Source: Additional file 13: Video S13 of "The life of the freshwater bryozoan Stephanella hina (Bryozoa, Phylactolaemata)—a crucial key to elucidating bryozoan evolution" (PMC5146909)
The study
The authors collected colonies of the freshwater bryozoan Stephanella hina from ponds in Japan (2014–2016), filmed living animals under a stereomicroscope, and described their colony form, body structure and behaviour. They also separated single zooids (the individuals of a colony) and manipulated them.

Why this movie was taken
It belongs to the experiments on the ectocyst, the transparent, sticky, jelly-like outer covering secreted by the animal, to which particles readily adhere. One solitary zooid, no longer connected to a colony, is handled to take its ectocyst off. The paper says forceps were used in most such cases; the caption does not name the tool. Single view, live animal, no stain or fluorescent marker; colours are natural. The tentacle crown (lophophore) region is described as having a reddish-brownish hue. Camera: Nikon J1 on a Nikon SMZ 1500. No clock or scale bar is given; many frames are repeats.

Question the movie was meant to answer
How is the zooid connected to its ectocyst, and how do the two behave when the ectocyst is pulled?

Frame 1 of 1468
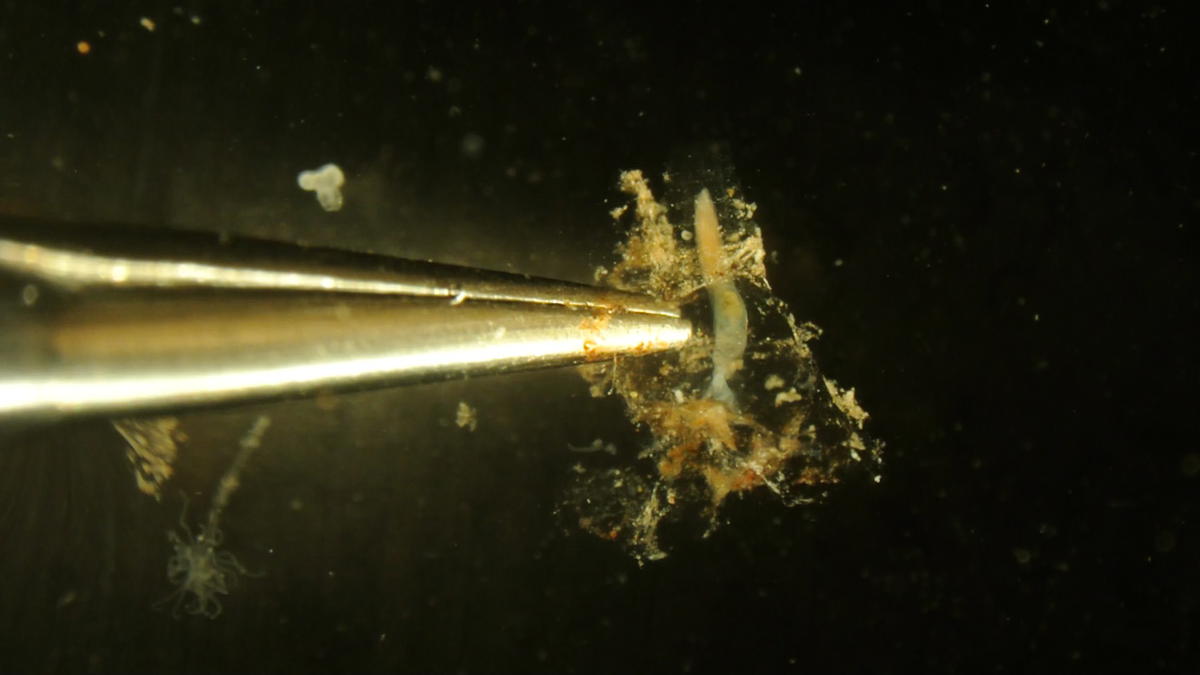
This solitary *Stephanella* zooid is a soft living tube inside a jelly coat that it secreted itself. The living body wall (endocyst) encloses a fluid-filled coelom, a U-shaped gut and the lophophore, whose ciliated tentacles gather food when spread. In phylactolaemates generally, body-wall contraction pressurises the coelom and pushes the lophophore out, while retractor muscles pull it back in. The epidermis secretes the ectocyst, which is almost invisible here; its extent is shown mainly by the grains and brownish detritus stuck to it, forming a ragged sleeve much wider than the animal.

The zooid is not feeding: its reddish-brown lophophore end is a narrow, pointed bundle with no tentacle fan, probably a withdrawal response to handling. Behind it, the pale trunk bends gently and carries yellowish patches, probably gut contents. The opposite end narrows to a whitish waist and then flares where it meets the densest debris, so it may be anchored there, although an overlap in this single view could look the same.

The forceps tips lie against the debris-laden coat beside the trunk, with the zooid still enclosed. Pulling will test whether the ectocyst is bonded along the whole body wall or held only at certain places, and whether jelly or animal yields first.

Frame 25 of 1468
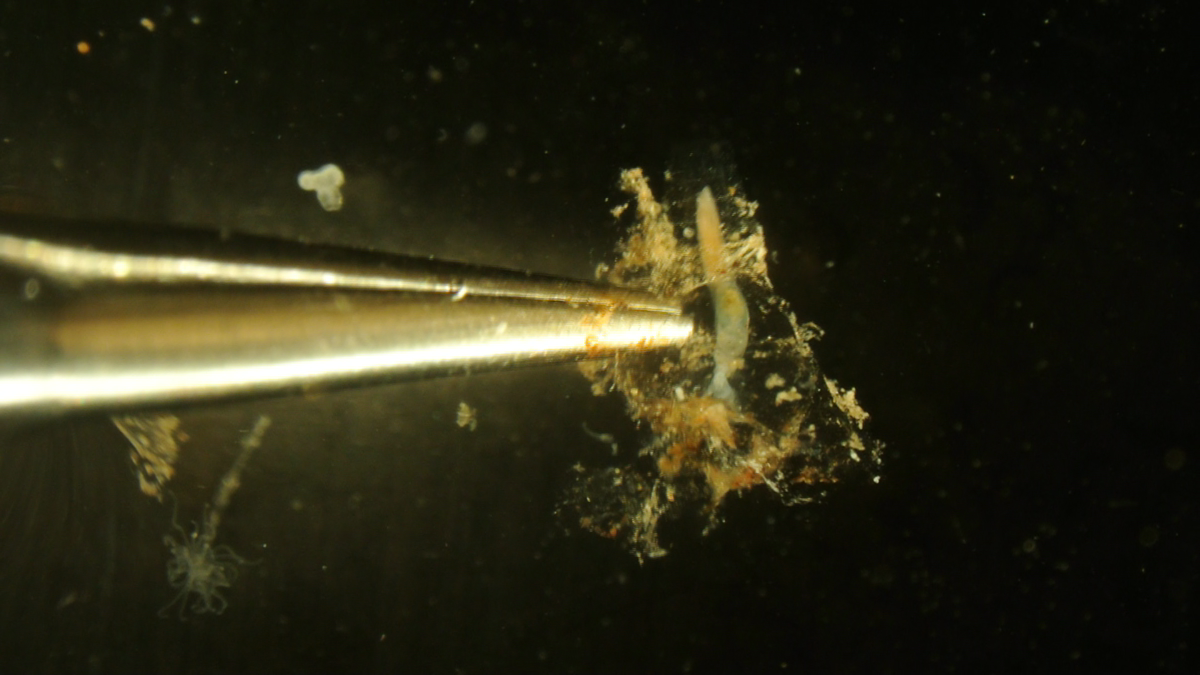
The zooid stays withdrawn and its jelly coat stays in place. The lophophore end remains a closed, pointed bundle, the trunk keeps its gentle bend, and the narrow whitish waist still leads into the same dense debris. The forceps shift only very slightly, and neither the coat nor the animal visibly stretches or slides, so no useful pull has yet tested the bond between them.

The lack of further shortening suggests that the zooid is holding a contracted posture rather than responding afresh to the touch. That is a weak inference, because the interval is short and includes repeated frames. The debris grains also keep their spacing around the trunk, as expected if an unloaded gel holds them, but this cannot show whether the gel is fixed to the epidermis or merely surrounds it. Anchorage at the waist end therefore remains a possibility, not a finding.

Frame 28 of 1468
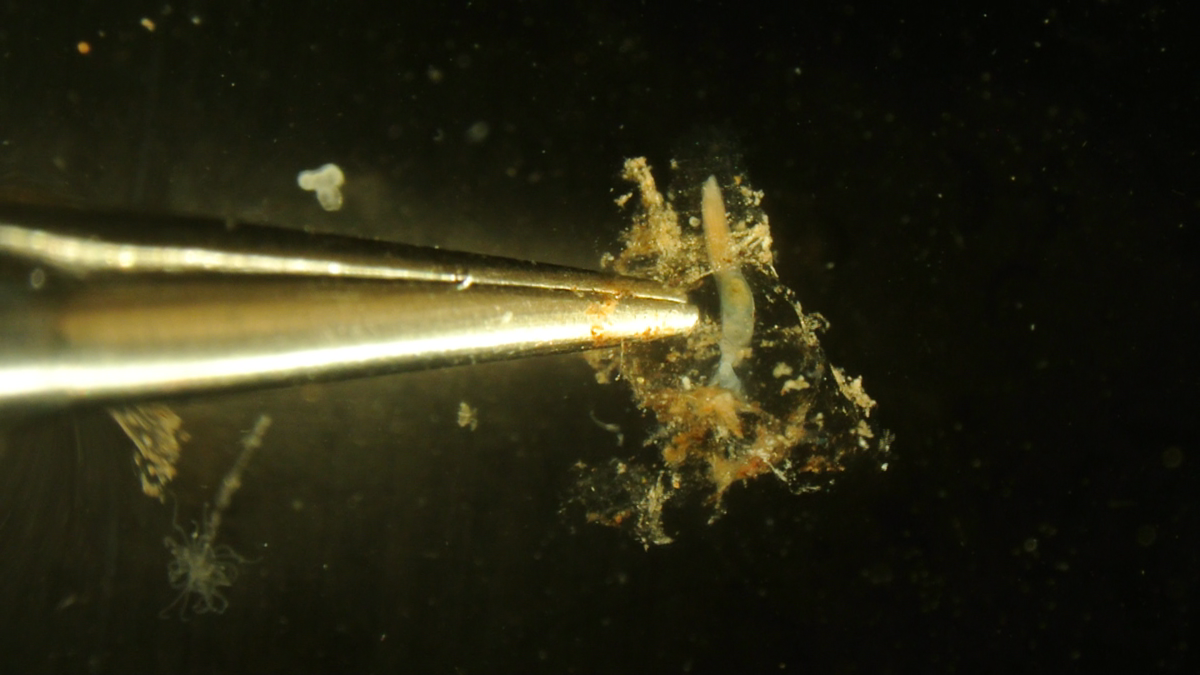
The ectocyst now carries the zooid along as one unit. The forceps shift slightly toward the lophophore end, and the debris-laden coat and the enclosed animal follow by about the same small distance, while loose particles nearby stay put, so this is not a movement of the whole field. The forceps are therefore holding the jelly or stuck to it, and the coat is probably not firmly attached to the dish.

The debris keeps its pattern around the zooid, and the trunk keeps its bend and its narrow whitish waist, with no clear slip or stretch. The gel is evidently cohesive enough to pass a gentle tug from the gripped spot across the whole sleeve. Such coupling could come from a bond to the epidermis, from anchorage at the waist, or simply from a snug surrounding gel, so the load is still too low to separate these. The lophophore stays a closed bundle, with no visible new contraction in response to being moved.

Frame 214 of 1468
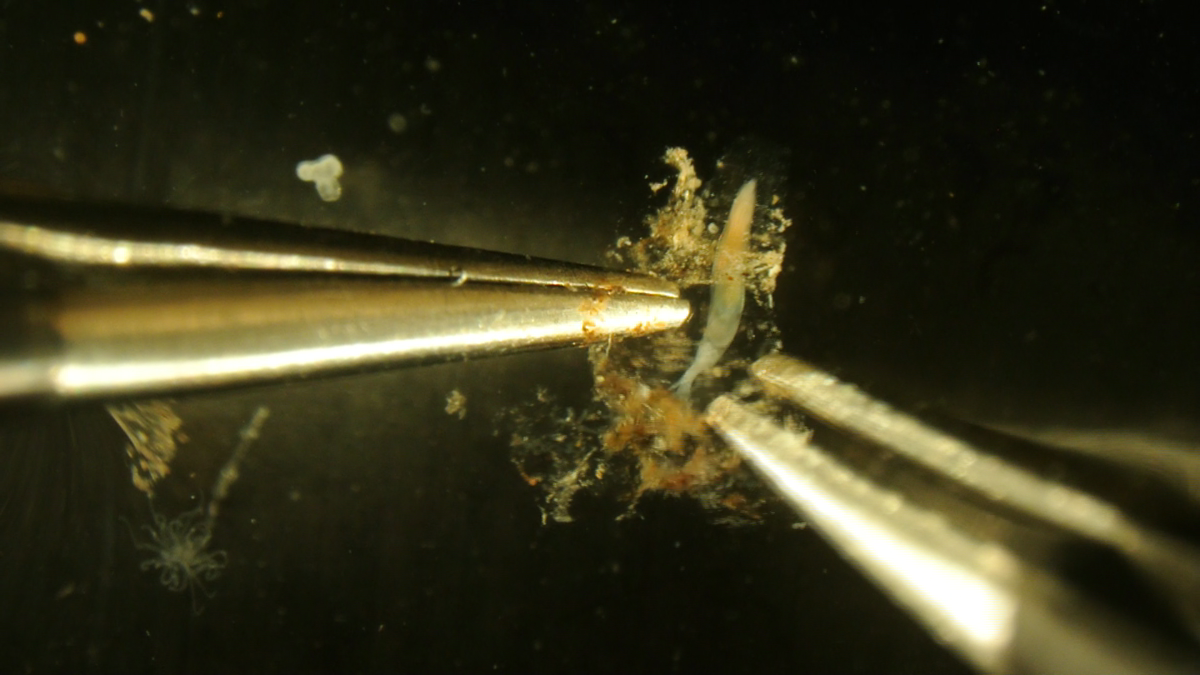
The ectocyst and zooid swing together as a second pair of forceps pushes into the coat's free side near the waist. The debris around the waist moves one way and the debris beside the lophophore the other, so the sleeve pivots about the first grip. The zooid tilts with it, and its waist stays at the dense debris, which strengthens the case for attachment there, although a snug gel could also carry it along.

The coat is not moving as a rigid block: its free margin folds inward where it is pushed, as expected of a soft, cohesive gel. The trunk's bend has partly straightened, and the waist now tapers into a thinner stalk. This is probably passive, from tension or pressure passed through the jelly, but a change in body-wall muscle tone or in viewing angle could contribute. The lophophore stays closed. The second forceps have opened and are narrowing again beside the waist, but the coat has not yet peeled away.

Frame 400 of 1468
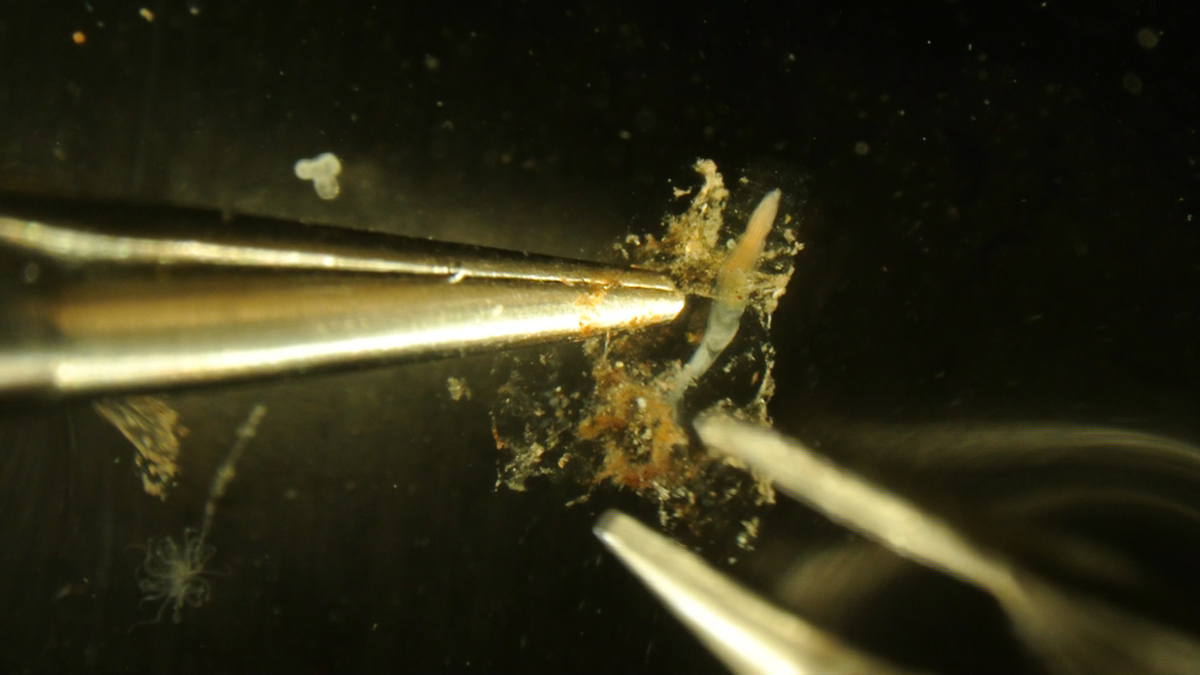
The ectocyst behaves as a stretchy, cohesive gel that takes most of each pull while the zooid rides along inside it. The second forceps pinch the coat beside the waist and draw it outward, pulling debris into strands toward the tips, then let go. Coat and animal swing back almost fully, from a tilt of about 30 degrees to nearly upright, so this first deformation was largely elastic. A second grip, farther past the waist, stretches the coat into a tapering web and swings the zooid over to about 50 degrees. Once those tips open, the zooid returns only about halfway, to roughly 25 degrees, so the gel has probably yielded or slipped somewhere. The debris-lined free margin now stands apart from the trunk with clear space, probably transparent jelly, between them.

The zooid keeps nearly the same length, so its tilt is passive rather than a contraction, and its lophophore stays closed. Its waist remains with the dense debris through both pulls, which supports a hold there, but enclosure by the gel could also explain this. The coat has not come off.

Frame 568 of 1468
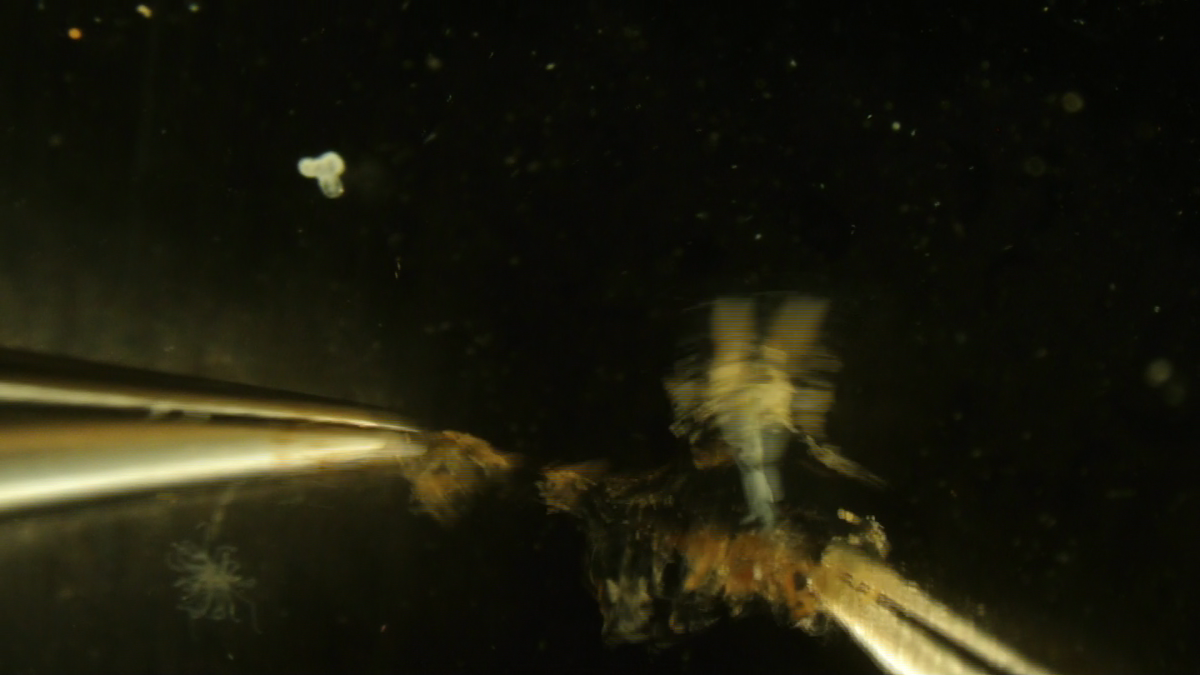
The ectocyst is now yielding within its own jelly, while the zooid stays with the larger piece. One more grip beside the waist swings the zooid a further 50 degrees or so, until it lies nearly crosswise, and draws its stalk straight; once released, coat and animal swing back only a little over halfway. Recoil is still present but again incomplete, as expected if the gel is giving way locally. The second forceps then close on the dense debris at the waist end and carry coat and zooid right away, leaving only a debris clump in the first forceps. A dark gap separates that clump from the remaining coat, so the gel has torn there or is joined only by clear jelly.

The zooid follows the debris held at its waist end and swings fast; its doubled outline is motion blending, not an opened lophophore. This strengthens the case for a hold at that end. A debris collar still clings around the upper trunk, however, so jelly remains there too, and whether it is bonded to the epidermis or merely wrapped around it is unresolved. No contraction is evident, though blur could hide a small one.

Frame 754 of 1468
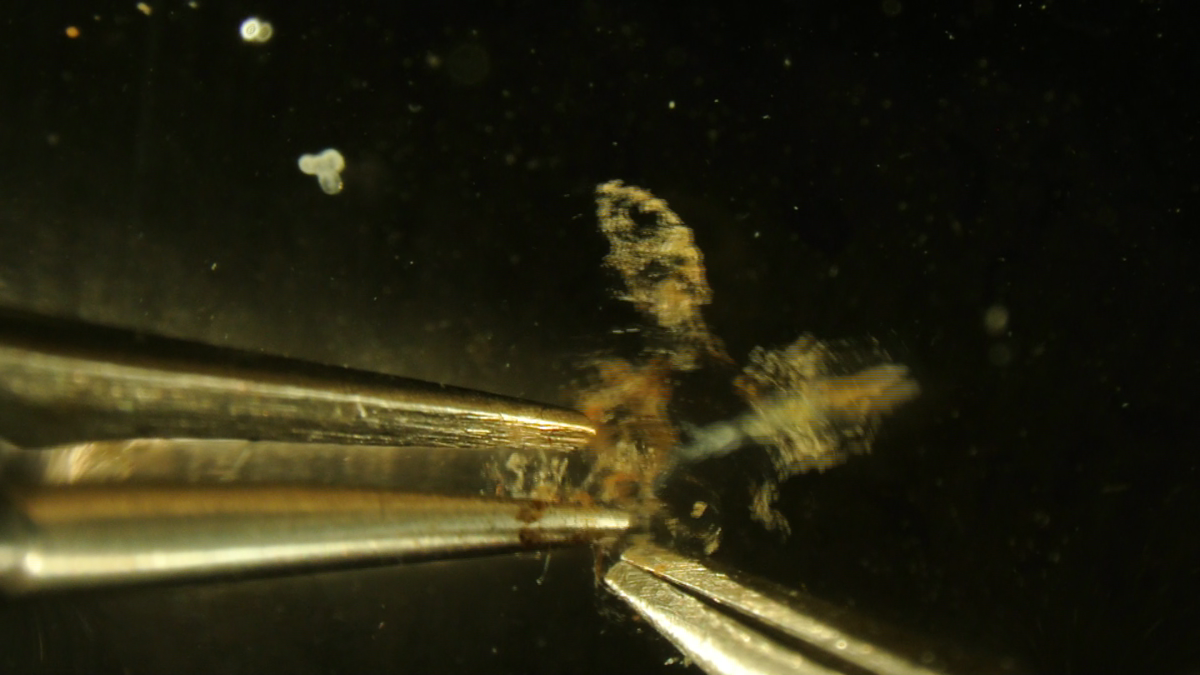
The ectocyst is separating into lobes that share a hold at the zooid's stalk end. The first forceps let go of their clump, reopen and pinch the brown debris there. When the grips are drawn apart, the first come away with only stuck fragments, while coat and zooid travel together with the second. The gel is thus sticky yet gives way locally before the animal comes free.

After they return, the second forceps lose their clear grip and the zooid swings sharply sideways, with its stalk base still at the brown debris. The detached-looking coat flap barely turns with it, so the angle between them widens: jelly no longer couples the whole sleeve. The zooid behaves as if hinged at its stalk, which favours a real hold there over simple wrapping.

The debris collar nevertheless turns with the upper trunk, so a bond or a snug fit persists there too. The lophophore stays closed, and the swing is passive. A small pale knob beside the stalk base could be a bud or damaged body wall.

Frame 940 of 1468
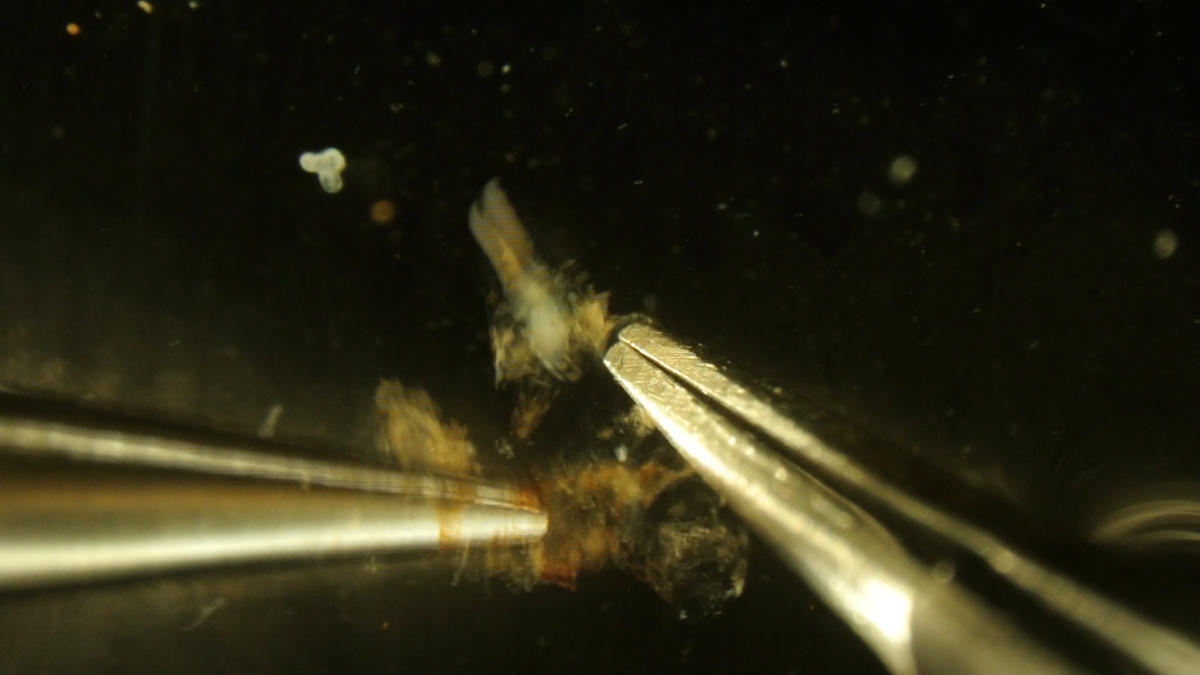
The zooid's stalk has let go of the debris it was hinged on. With the first forceps clamped on the brown debris and the second pair released, the pale stalk first runs clearly toward that debris across an otherwise dark gap, strong support for a local hold there. The second forceps open astride it; the stalk is drawn out into a thin pale thread, then the thread is gone and the body ends in a short free point. Visible body length drops abruptly by about a third, while the lophophore bundle stays closed. The tips remain apart throughout, so a cut between them is unlikely; a stretched attachment pulling loose and recoiling fits better. The recoil could be elastic, muscular or both, making this the first candidate for an active response. As the forceps later close, the point draws in to a blunt base, perhaps a further contraction, though tilt could look similar.

The tips close beside the debris collar. When the first forceps then shift, collar and zooid move with them and the brown mass while the second tips stay still, so clear jelly probably still joins the animal to that mass although no stalk is visible. Collar and trunk move together, so that jelly still grips or is bonded to the upper body wall. The doubled lophophore tip is motion blending, not tentacle opening.

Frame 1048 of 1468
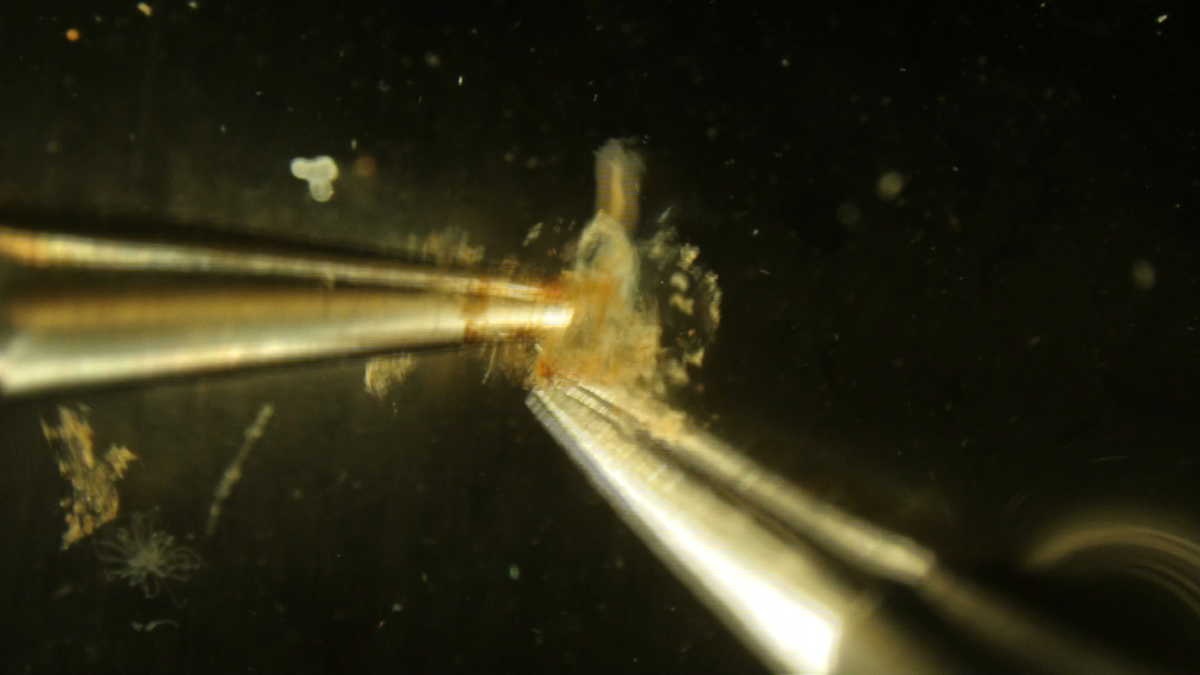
The zooid's main hold moves from clear jelly near the first forceps to the remaining collar, which begins to slide down the trunk. At first the animal, still in its collar, follows the first forceps and the brown mass, while the second forceps keep only a small debris clump; so although the stalk has gone, jelly still couples them. The second forceps then reopen and pinch the collar itself. Now the zooid swings to trail from these tips, and collar and animal are drawn well away from the brown mass across a wide dark gap, so that last link has stretched thin or parted.

As the zooid is dragged, the collar shifts from around the yellowish gut region to the base, leaving most of the trunk clear of debris. The jelly therefore slips along the body wall rather than being firmly bonded to it there, while the base stays held, although the forceps may also have caught the animal itself.

The lophophore's closed point is beginning to fray into pale tentacle tips. Partial eversion as the coat slides off is possible, but drag during the tow could also part them. Both grips are finally brought together, so zooid and brown mass overlap; this looks like repositioning for another pull, not reattachment.

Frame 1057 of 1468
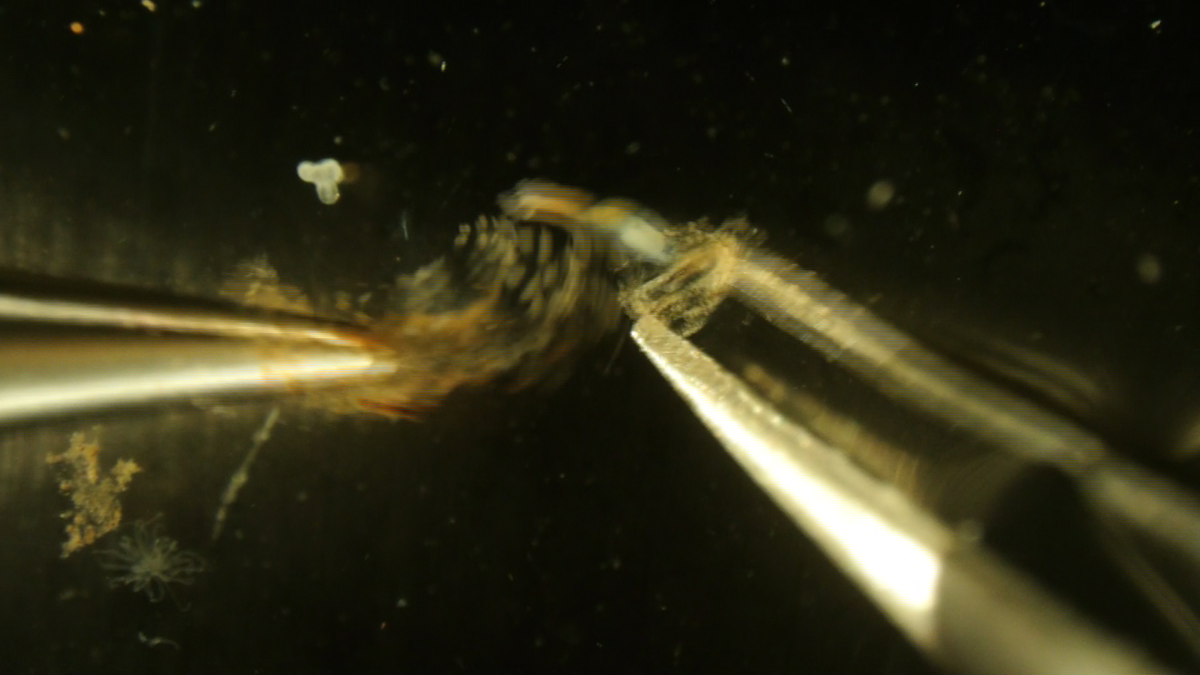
The ectocyst is being drawn apart in two directions, and the zooid now seems held mainly by its narrow base. As the first forceps pull away with the brown mass, the flap of jelly and grains sweeps past the zooid toward them and trails as a blurred debris strip reaching near the upper trunk. The zooid swings about a quarter turn with this pull, a passive movement because it follows the forceps. The strip shows that some jelly again couples it to the first grip, perhaps by sticking or being pinched when the two were brought together.

Briefly, a pale, tapered base shows above a debris ring with a dark centre, as expected if the collar has slid down to that end. The second forceps then open, and sticky gel spans both tips as a web with the base still beside it. Adhesion to metal, not only to epidermis, could therefore hold the collar. Blur hides whether the tentacle tips are still frayed.

